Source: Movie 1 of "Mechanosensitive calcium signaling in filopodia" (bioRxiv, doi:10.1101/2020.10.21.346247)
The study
The authors use optical tweezers to pull on single filopodia (thin, actin-rich membrane projections) of cultured human cells through microbeads attached near the filopodia tips, and monitor calcium inside the filopodia.

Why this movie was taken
It is a no-force control. A HEK-293 cell (described in the text as wild type) expresses mApple-myosin X (red), which induces filopodia and usually clusters at their tips, and the calcium sensor GCaMP6f (green, brighter when calcium rises). A fibronectin-coated polystyrene microbead is attached to a filopodium. In these experiments the trap held the bead on the filopodium for about 2-3 s and was then turned off, so no pulling force is applied. Left panel: bright field, green and red combined; right panel: green only. The caption describes one bead; any other bead-like object is not explained. The printed clock runs from 0 to 262 s; recorded at 2 frames per second, but this file has 106 frames, so about 2.5 s per frame. No scale bar is given.

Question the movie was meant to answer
Without pulling, what happens over time to the bead and to calcium in the bead-attached filopodium and in the other filopodia?

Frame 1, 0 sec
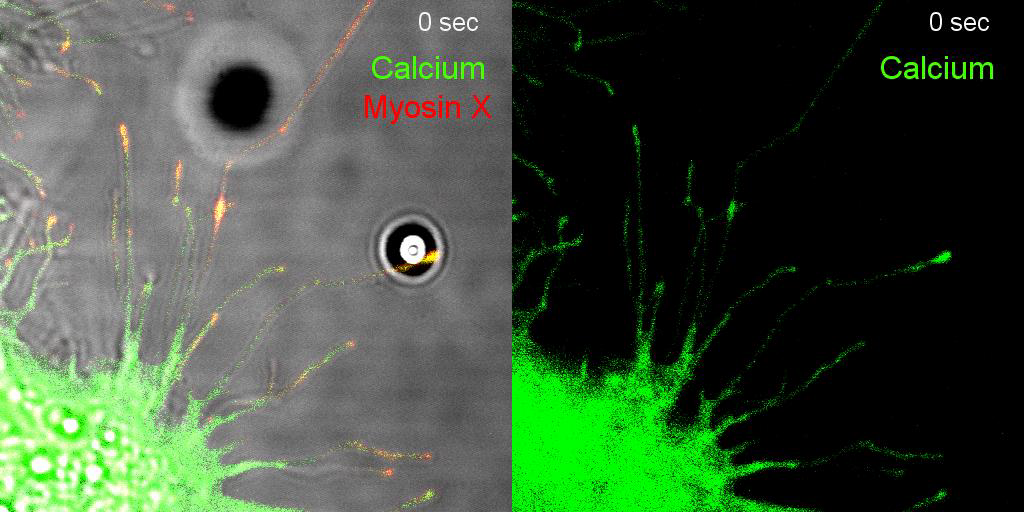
This HEK-293 cell extends many filopodia, thin membrane tubes filled with bundled actin. In general, actin polymerizes at the tip while the bundle flows rearward, and myosin X walks tipward, carrying cargo that includes integrins. Here myosin X marks several tips, plus patches along shafts, as expected in cells overexpressing it. The fibronectin-coated bead probably binds integrins near a tip, and if that link couples to flowing actin, the filopodium could draw the bead toward the cell without outside pulling. With the trap released, the experiment asks whether adhesion and the cell's own traction are enough to raise calcium, which might enter through membrane channels or spread from the cell body.

At the start, the in-focus bead sits at the end of a long, bent filopodium, where myosin X and GCaMP6f overlap. GCaMP6f is brighter at this tip than along its faint shaft or at most neighbouring tips. That could mean locally raised calcium, but also more cytoplasm and sensor in a swollen tip, or light focused by the bead; one frame cannot separate these. Other filopodia are mostly dim, consistent with low calcium in little cytoplasm. The cell body is saturated, so its calcium cannot be judged. The out-of-focus dark sphere is unexplained.

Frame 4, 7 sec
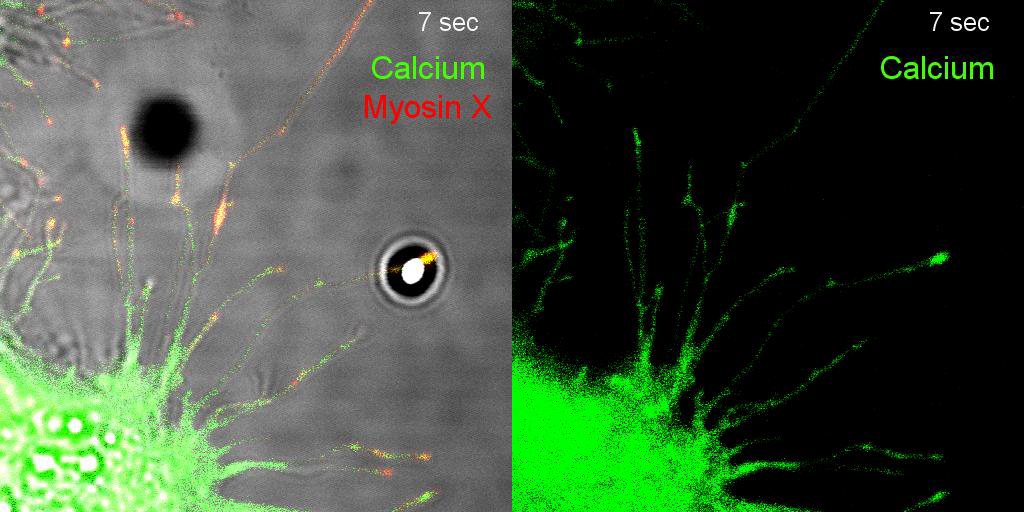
The bead probably came free of the trap during this interval and is settling on its filopodial tether. It shifts sideways by almost half its diameter, mostly between 2 and 5 s, from one side of the shaft toward the other, and its changed bright-field pattern suggests a height change too. Because the trap hold lasted 2-3 s, my earlier "trap released" may not apply to the first frames. The filopodium's tip barely moves, so the bead is probably pivoting about a flexible adhesion. Sustained pulling by retrograde actin flow is not yet evident. The dark sphere instead wanders much farther without displacing filopodia, which fits an unattached bead above them.

GCaMP6f stays bright at the bead-bearing tip, with no clear rise and no wave along the shaft. Its persistence despite the bead's shift makes light focusing less likely, leaving raised calcium or accumulated sensor. Neighbouring filopodia only sway and flicker, so adhesion has triggered no detectable calcium response yet.

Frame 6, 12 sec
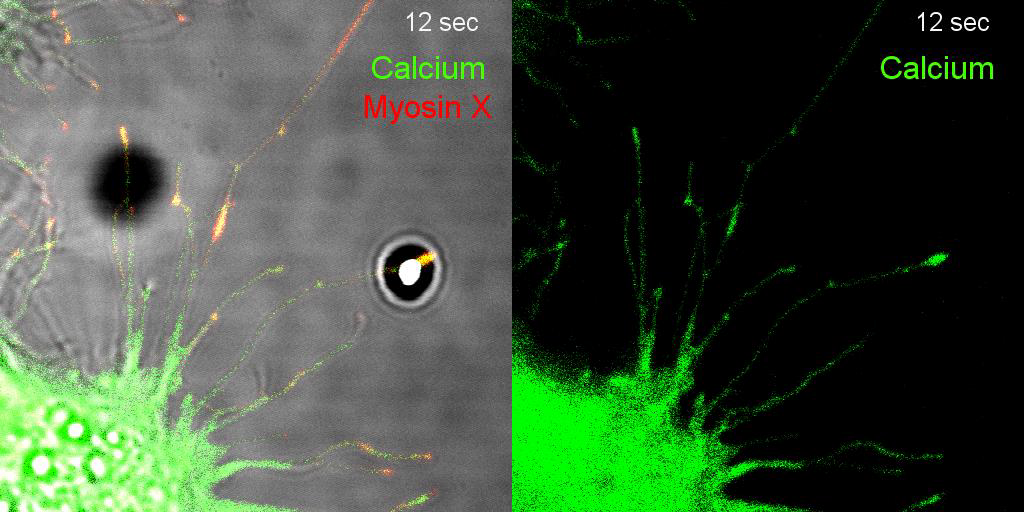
The filopodium now holds the bead as a loose thermal tether, with no net pulling yet. The bead swings sideways by about a quarter of its diameter by 10 s, then returns almost to where it was at 7 s, while the tip stays nearly still. Reversible rocking like this fits Brownian motion on a flexible adhesion, so my earlier reading of the first shift as release and settling is less secure; it may have been the same wobble. Retrograde actin flow in other filopodia typically runs at tens of nanometres per second, so any traction over 5 s could hide beneath this rocking.

GCaMP6f stays bright at the bead-bearing tip without a clear rise or spread down the shaft, so passive jostling produces no detectable calcium change there. Neighbouring filopodia also hold steady. The dark sphere drifts over several of them without bending them or changing their calcium signal, strengthening the view that it is unattached.

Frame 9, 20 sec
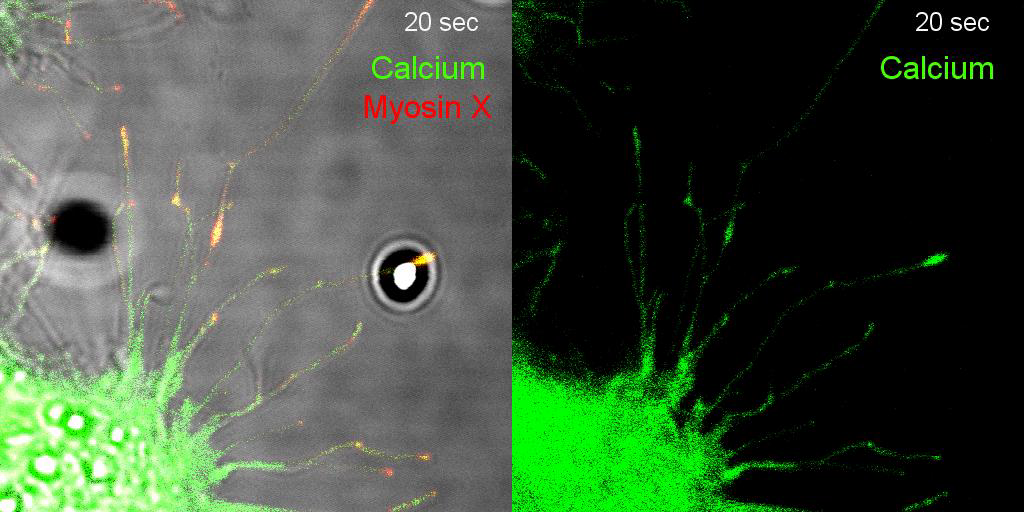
The bead-bearing filopodium still shows no clear pulling or calcium response. Its bead edges cellward by about a tenth of its diameter while the tip holds nearly still. That direction would suit retrograde actin flow, but the step is smaller than the earlier rocking. GCaMP6f remains bright at this tip without a sustained rise or spread down the shaft.

Other filopodia bend passively. The filopodium just below the bead gains GCaMP6f signal at its far end by 17 s, where bright field already showed its tip at 12 s, so this tip has probably swung into focus rather than elongated or raised calcium. On another shaft, an elongated myosin X patch creeps slightly cellward while the kink farther out stays in place; myosin X carried rearward with actin is possible, but swaying could mimic it.

The dark sphere crosses shafts without dragging them and grows sharper, probably sinking toward the focal plane while still unattached.

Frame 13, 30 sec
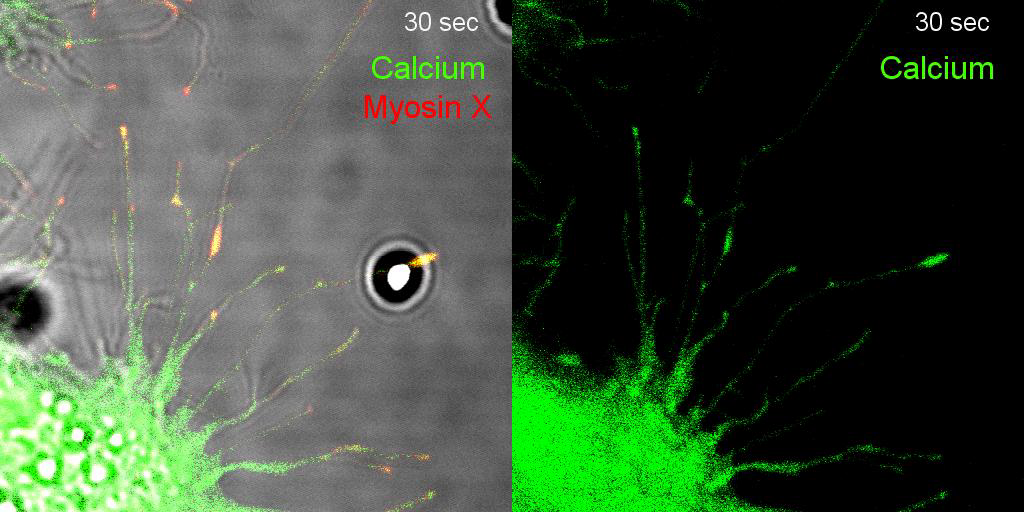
The filopodium now seems to be drawing its bead toward the cell with its own machinery. The bead moves cellward in small same-direction steps, adding roughly an eighth of its diameter to the earlier shift, while the tip stays put and more of its myosin X patch emerges from behind the bead. Thermal rocking would be expected to reverse, so my "loose thermal tether" reading weakens. The bead is probably sliding along the shaft, coupled through integrins to rearward-flowing actin, rather than riding a shortening filopodium.

On another filopodium, the elongated myosin X patch continues cellward past a stationary kink, strengthening the case for rearward transport over swaying. GCaMP6f travels with it, suggesting a cytoplasm-filled swelling.

Calcium shows no matching response: GCaMP6f at the bead-bearing tip stays bright without a sustained rise, and no wave runs down the shaft. Any internal traction is therefore insufficient, so far, to evoke a detectable calcium signal. The dark sphere still roams freely, now near the cell margin.

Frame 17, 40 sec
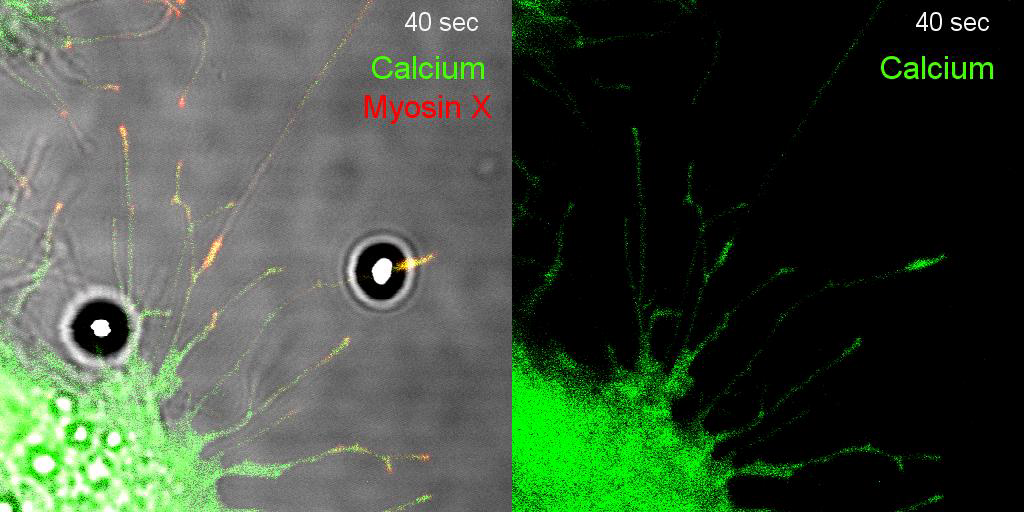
The cell's own actin machinery is probably now hauling the bead inward. The bead moves cellward in every frame, in nearly equal steps totalling about a quarter of its diameter, faster than before and without reversing. If it is 1-2 µm wide (size not given), that is roughly 25-50 nm/s, within typical retrograde-flow speeds. The filopodium's tip stays put while the bright myosin X and GCaMP6f patch slides back with the bead, leaving a thinner trail. This fits a carried swelling better than a calcium rise confined to the tip, though light focusing by the bead is possible again. GCaMP6f shows no sustained rise or wave along the shaft.

On the other filopodium, the myosin X patch keeps moving cellward, and between 37 and 40 s the kink straightens abruptly. A side attachment probably let go under tension, without a detectable calcium response.

The dark sphere comes into focus at the cell margin but still travels freely, so it is not yet firmly bound.

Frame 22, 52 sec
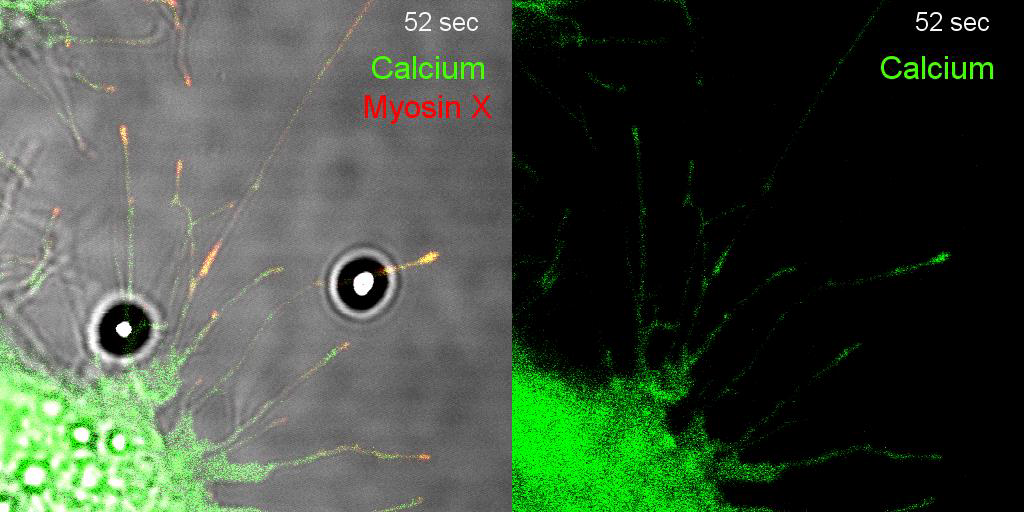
The bead-bearing filopodium keeps hauling its bead cellward along the shaft, by about 0.4 of a bead diameter over 12 s without a clear reversal. The tip stays in place, so the filopodium is not shortening; integrins coupled to rearward-flowing actin remain the likeliest link.

Myosin X and GCaMP6f now split into two groups. One patch dims but still travels cellward just behind the bead, covering about the same distance, as expected if a cytoplasm-filled swelling and the bead ride the same flow. Behind it, both signals build into a small bulb at the tip by 50-52 s. Fresh myosin X may have walked or been held there along with cytoplasm, though tip focus could contribute. Because both signals change together, the brighter tip is not good evidence for a calcium rise, and no wave runs down the shaft. Internal traction therefore still evokes no distinct calcium response.

On the neighbouring long filopodium, the myosin X patch creeps slightly farther cellward. A slight bend returns farther out, so the earlier straightening may not have been a lasting detachment. The dark sphere still wanders back and forth at the cell margin.

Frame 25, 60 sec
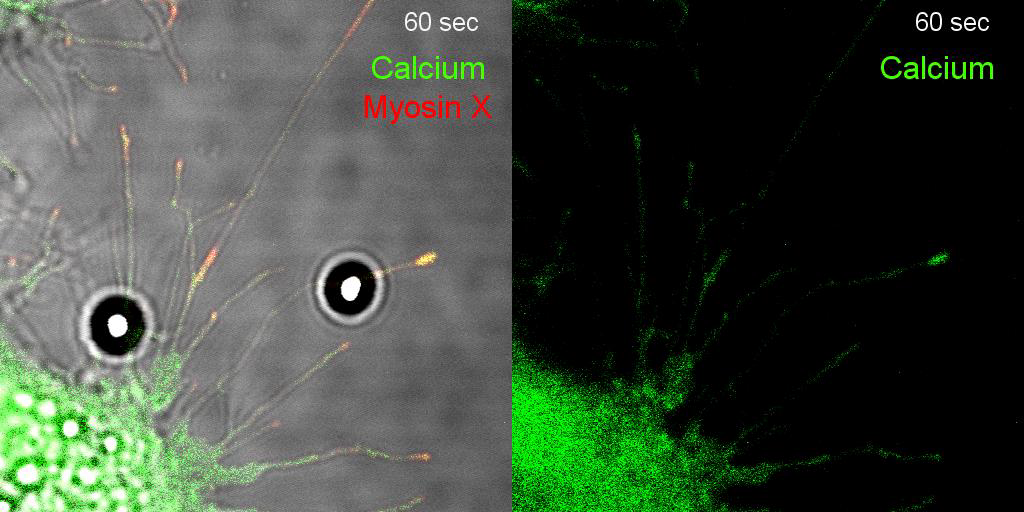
The bead-bearing filopodium is still drawing its bead steadily cellward, by about a quarter of a bead diameter in 8 s with no reversal, much the same pace as before. Its tip slips back only slightly, so the bead's travel is still mostly along the shaft, as expected if integrins couple it to rearward-flowing actin. Myosin X and GCaMP6f stay concentrated in the tip bulb, now well separated from the bead, so bead lensing no longer explains that brightness. Sensor-rich cytoplasm remains as likely as raised calcium.

At 60 s, GCaMP6f dims by roughly a sixth to a quarter across the cell body, cell margin and bead-bearing tip within a single frame, while myosin X at that tip does not. A simultaneous drop shared by all these parts fits weaker excitation or detection of the sensor better than a calcium fall or a focus shift, so it says little about the cell. No wave leaves the bead. At the filopodial bases, a loop of membrane fills into a fan and a broad trunk narrows, probably ordinary lamellipodial remodelling. The neighbouring myosin X patch creeps cellward, and the dark sphere wanders only a little.

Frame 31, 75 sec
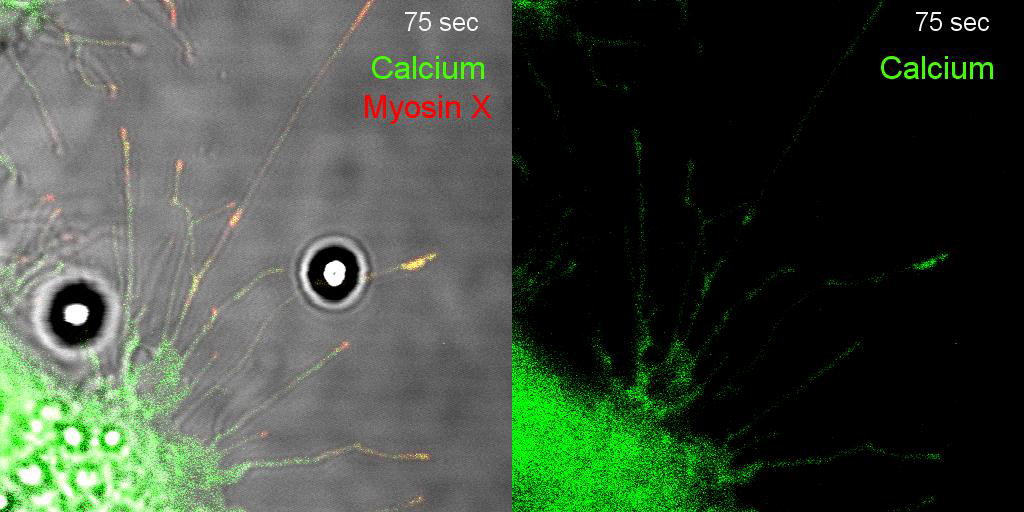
Myosin X traffic on the neighbouring long filopodium reverses direction. Part of its elongated patch runs tipward between 60 and 67 s, covering about one bead diameter, then stops where a thin side strand meets the shaft. A GCaMP6f-richer remnant stays behind. The fast portion fits myosin X motors walking toward the tip, perhaps carrying a small cytoplasmic swelling, since some GCaMP6f accompanies it; elastic recoil of the shaft is an alternative. My earlier picture of steady rearward carriage therefore described only one phase.

The bead filopodium still brings its bead cellward, by roughly a quarter of its diameter along the shaft. A sideways step between 65 and 67 s is probably pivoting on the adhesion rather than transport. The tip stays nearly in place while its myosin X and GCaMP6f bulb stretches cellward, so contents are redistributing again. No sustained calcium rise or wave accompanies either movement.

Near the cell edge, a faint myosin X spot advances outward, possibly a growing filopodium. The dark sphere still roams, defocusing late, so it remains unattached.

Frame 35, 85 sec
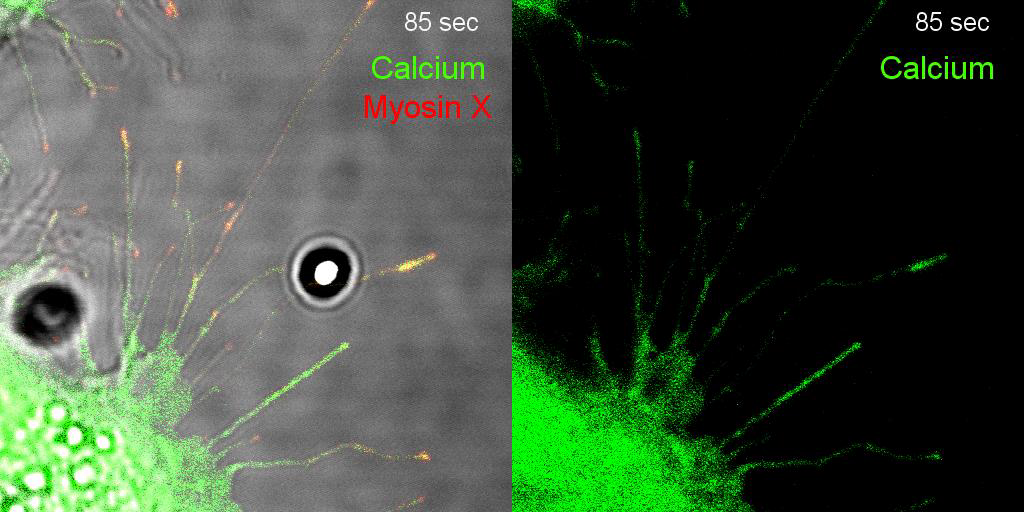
A filopodium without a bead now probably has a spontaneous calcium rise. The straight filopodium below the bead-bearing one is faint through 82 s, then GCaMP6f brightens about fourfold along its whole length by 85 s. Its shape and tip position hold, and its tip myosin X does not brighten in parallel, so a calcium rise fits better than refocusing or cytoplasmic filling. One frame interval is too coarse to show whether calcium entered along the shaft, at the tip or from the base. In the same frame the cell body brightens by about a fifth and the margin by about a third, roughly undoing the abrupt dimming at 60 s, so part of that is probably an imaging change. No other filopodium shows a comparable jump, so it cannot explain the fourfold rise.

The bead-bearing filopodium shows no such jump, although its bead moves cellward by about a sixth of its diameter while the tip bulb stays nearly in place. Internal traction continues without an evident calcium response.

On the long neighbour, the myosin X patch creeps cellward again and loses GCaMP6f, so its tipward run was brief.

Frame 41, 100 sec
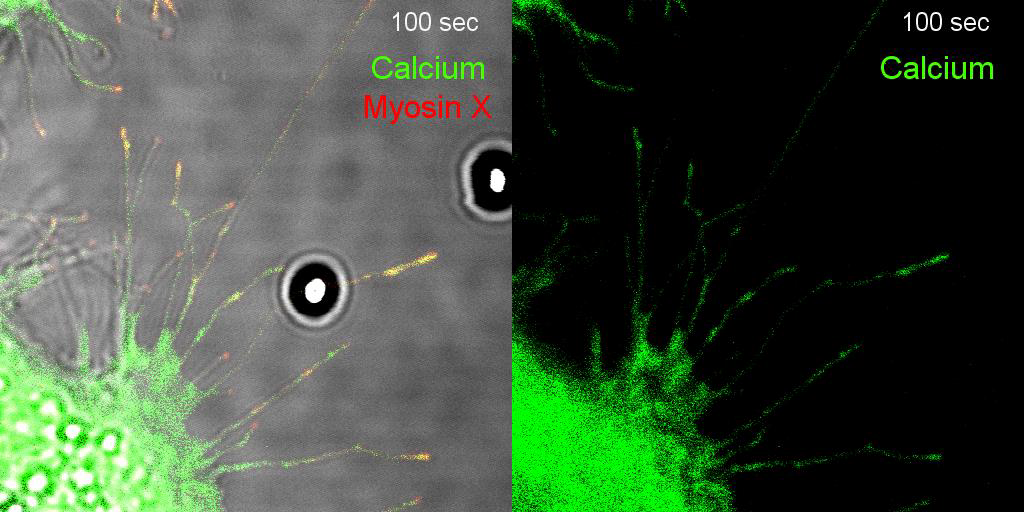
The spontaneous calcium signal in the bead-free straight filopodium was a brief flash. GCaMP6f returns close to its earlier dim level by 87 s, within one frame, while the filopodium keeps its shape and position. Such a fast rise and fall suits brief calcium entry followed by extrusion, buffering or diffusion, although a one-frame artefact cannot be excluded. It does not recur here.

The bead-bearing filopodium keeps drawing its bead slowly cellward. Most of the bead's displacement is a sideways swing across the shaft between about 87 and 92 s, probably pivoting on its adhesion at a bend. The tip holds still while its myosin X and GCaMP6f bulb splits, and one part trails cellward. The paired signals suggest cytoplasm and motor redistributing, not a calcium rise.

On the filopodium just cellward of the bead, a myosin X patch advances tipward until about 92 s, then stalls. At the margin, the lamellar fan withdraws between filopodial bases, leaving tapered spikes. The dark sphere drifts out of view, and another unexplained bead enters by 97 s without touching these filopodia.

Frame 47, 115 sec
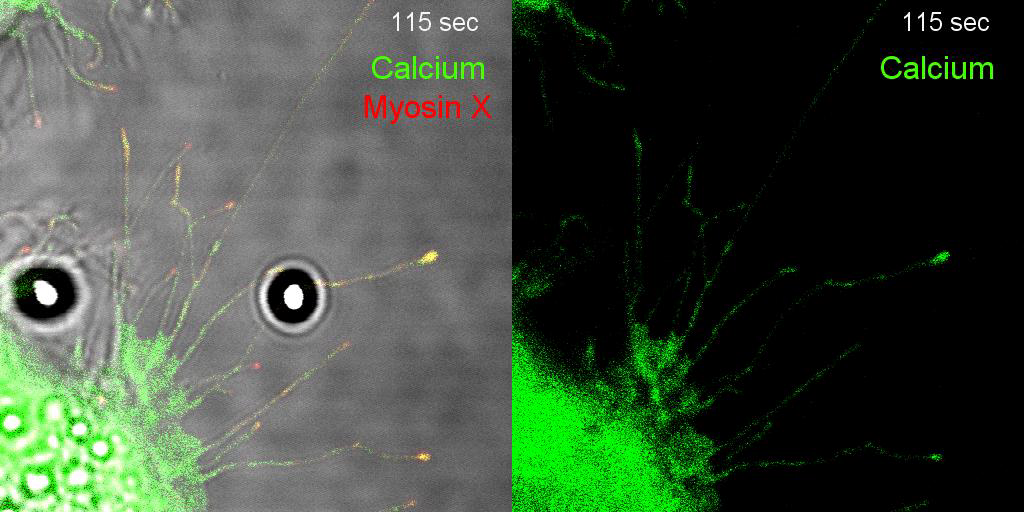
The bead-bearing filopodium pulls its bead inward more strongly: the bead moves cellward by about half its diameter, with most of that after 107 s and no clear reversal. The tip slips back only slightly, so transport along the shaft, probably by integrins gripping rearward-flowing actin, still fits best. The trailing myosin X and GCaMP6f packet also moves about half a bead diameter cellward, thinning as it goes, so packet and bead keep pace as if riding the same flow. From about 105 s a separate compact bulb brightens at the tip. Because both signals brighten there together, motor and cytoplasm gathering, or sharper focus, explains this at least as well as a calcium rise. No calcium wave runs along the shaft.

The bead now overlaps the neighbouring filopodium's tip, also without a calcium flash, though contact is uncertain.

Closer to the cell, a short filopodium probably elongates, as its myosin X-marked tip advances about half a bead diameter, mostly after 107 s. In the concave margin, a small spike shortens while a myosin X spot at its base moves into the cell edge, consistent with retraction and rearward flow. Extension and withdrawal therefore coexist, neither with detectable calcium signalling.

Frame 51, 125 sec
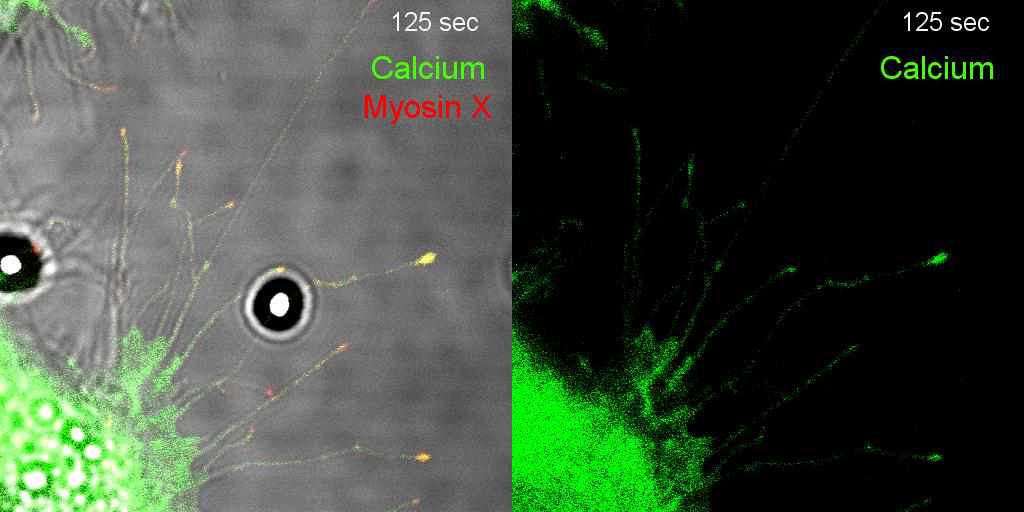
The bead-bearing filopodium keeps hauling its bead inward, by roughly a third of its diameter, in uneven steps with sideways rocking on top. Its tip stays in place and its compact myosin X and GCaMP6f bulb stays bright without a further sustained rise. The bead also slides past the neighbouring filopodium's stationary tip, so that contact is weak or absent.

On the long filopodium, a GCaMP6f-rich patch moves steadily cellward by about a third of a bead diameter. Its similar pace supports a shared rearward actin flow, with the bead gripping it and the patch probably a carried swelling.

The short filopodium near the cell sweeps its myosin X tip sideways by about half a bead diameter until it overlaps the straight filopodium. My earlier elongation may therefore have been partly swinging. Neither filopodium flashes calcium. At the concave margin, the small spike shrinks further. The bead at the cell margin still roams, so it remains unattached.

